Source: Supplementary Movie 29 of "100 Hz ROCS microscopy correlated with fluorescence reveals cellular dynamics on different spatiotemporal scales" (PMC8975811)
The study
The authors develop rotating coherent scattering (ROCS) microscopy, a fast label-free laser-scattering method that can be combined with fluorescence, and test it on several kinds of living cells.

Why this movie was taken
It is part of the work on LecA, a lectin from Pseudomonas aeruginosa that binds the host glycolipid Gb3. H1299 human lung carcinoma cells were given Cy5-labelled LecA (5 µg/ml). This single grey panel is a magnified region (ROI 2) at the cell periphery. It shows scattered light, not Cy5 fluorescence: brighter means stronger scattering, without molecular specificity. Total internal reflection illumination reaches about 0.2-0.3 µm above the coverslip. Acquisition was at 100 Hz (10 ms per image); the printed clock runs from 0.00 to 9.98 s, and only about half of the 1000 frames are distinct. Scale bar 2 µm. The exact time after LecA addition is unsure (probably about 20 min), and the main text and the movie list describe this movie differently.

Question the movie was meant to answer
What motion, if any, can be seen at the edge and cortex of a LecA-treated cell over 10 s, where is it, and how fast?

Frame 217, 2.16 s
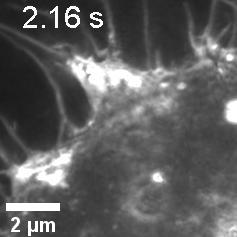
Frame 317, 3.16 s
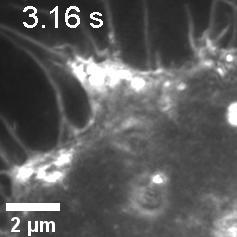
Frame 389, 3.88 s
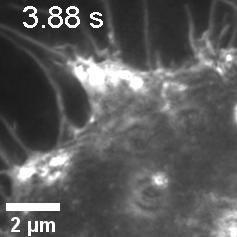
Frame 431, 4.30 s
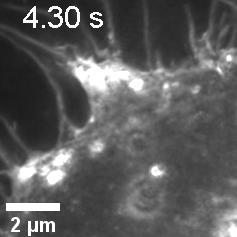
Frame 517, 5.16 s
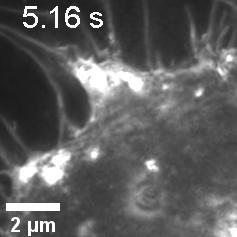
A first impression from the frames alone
Rounded bodies at two fibre bases lose their form and short tilted streaks appear in their place within about 3 s. Seen: compact rounded bodies sit at the fibre bases up to about 2.2 s. By about 3.1 s one has dispersed and the other is drawn into a tilted rod. By about 4.8-5.2 s both rounded forms are gone and a streak persists, while a neighbouring bright spot at the same corner stays in place, which argues against focus drift. Established: adhesions usually last minutes, so dissolving in seconds is fast for them. Inference: vesicles or membrane reservoirs at the fibre roots may unfold or be pulled into a rod, or an actin bundle may rotate.

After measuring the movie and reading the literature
Bright fibre roots fade in seconds
At one corner of one lectin-treated cell, two of two bright blobs at the roots of thin protrusions faded over two to four seconds, one of them while drifting towards the cell, and the lasting bright streak nearby was already there and did not replace them.

Tests that the mechanism needs and that could not be run come first: actin, myosin II and membrane labels at this corner, two-angle or azimuth-resolved ROCS, and an untreated H1299 cell. What follows is one corner of one cell in one recording.

Seen: thin fibres join the cell margin at the upper right, and compact bright bodies sit at two neighbouring roots. Both (2 of 2) stay nearly unchanged for about 2 s and then fade, the right with its midpoint at 3.1 s over 2.0 s, the left at 3.4 s over 3.7 s. By 4.9 s they keep 12% and 31% of their contrast, while a spot about 0.7 µm away keeps 80%. Whole-field drift, brightness and repeated images do not explain it. Movie 31, the same recording with an agreeing clock, shows the same loss in log scale.

The streaks are a different matter. The persisting one lies 1 µm away and was there at 0 s with the same contrast. The tilted rod is probably an older flank left beside the fading right body: its site never brightened, and the tracked peak jumps there rather than travelling. A new streak does form on the left fibre shaft from about 5 s, but a link is not shown.

The left body truly moves: 0.19 µm cellward in 2 s, and a shifted copy fits far better than fading in place (R2 0.72 against 0.18). The left fibre also shifts 0.11-0.15 µm. This favours ordinary rearrangement of the roots, about 45%. Against it, the right body does not move smoothly, total corner signal falls, and the margin brightening I first counted as support is no larger than changes elsewhere on the margin. Lifting out of the evanescent field and interference stay open. Cause and mechanism are untested; nothing ties the event to LecA.

Such losses are common: 12 of 51 other equally strong features in this cell lost half their contrast in 4.9 s, though these include moving particles. My counts limited to cell edges failed their positive control, so I draw nothing from the LecA-free J774 cells.

The source shows this field as ROI 2 of Fig. 7g, at 5 min after LecA, and analyses travelling particles only; Fig. S8 adds nothing on roots. The nearest paper opened, PMC2910478, has myosin-filled knobs at filopodial bases and rearward transport over minutes. What is left as new is a seconds-scale, label-free description of two bodies, a modest case of known protrusion remodelling.

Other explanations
1. Local lifting of roots out of the 0.2-0.3 µm evanescent field, about 25%. For: corner signal falls without return by 10 s at R; R mainly fades in place. Against: L drifts; spot 0.7 µm away keeps 0.80 contrast. Test needed: two-angle ROCS; cannot be run.
2. Interference between close scatterers as they shift, about 20%. For: source says structures below about 160 nm can be ill-formed even with full rotation; R's peak jumps. Against: smooth fading over 2-3.7 s. Test needed: separate azimuths; cannot be run.
3. Vesicle or membrane reservoir unfolding, or exocytosis, about 7%. For: compact start. Against: no abrupt step; rod not derived from R. Test needed: membrane label.
4. Adhesion disassembly, about 2%. Nothing identifies an adhesion.
5. LecA-driven event, about 1%. No Cy5 in this movie and no untreated H1299 cell; the authors found no link between LecA and cortex dynamics.

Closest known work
Nearest, opened (passages): PMC2910478. B16F1 cells: myosin II enters a knob-like structure at the base of lateral filopodia, spreads along them, and merged filopodia are carried rearward. Same site and cellward transport; differs in minutes rather than seconds, labels, no LecA, and the knob fills with myosin rather than fading.
PMC8975811 (source, opened): filopodial backbone retraction and tip search in J774; not root bodies in H1299.
PMC4964612 (opened passages): ROCS at 44-63 Hz shows fast actin reorganisation and filopodium bending in J774.
PMC8960877 (opened passages): filopodia twist, bend and coil over seconds to minutes; no root fading.
PMC6689027 (search opening only): myosin IIA at filopodia bases correlates with lifetime.
Left as new: only the label-free, seconds-scale description of two root bodies at one corner.

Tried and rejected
Rejected as causes: whole-field drift, brightness change, repeated images, clock error, saturation hiding the shape.
Rejected readings: R body turning into the persisting streak; R pulled into the tilted rod; margin brightening as evidence of transfer, which I held in the first version.
Failed tests: three edge counts. Checks did not pick up the two bodies; in a check the cell outline was wrong along the top and placed the bodies more than 6 µm inside. So the J774 comparison (7.5% against 12.5%) is withdrawn as evidence about LecA or edges.
Valid count: the whole-image count does find both bodies. Of 53 equally strong features, 14 lost half their contrast at 4.9 s (12 of the other 51), 0 of 53 at 0.05 s. It includes moving particles, so it is not a matched count of roots.
Return of bodies: not seen at R by 10 s; L's site rises late (82 to 106) alongside the fibre streak.

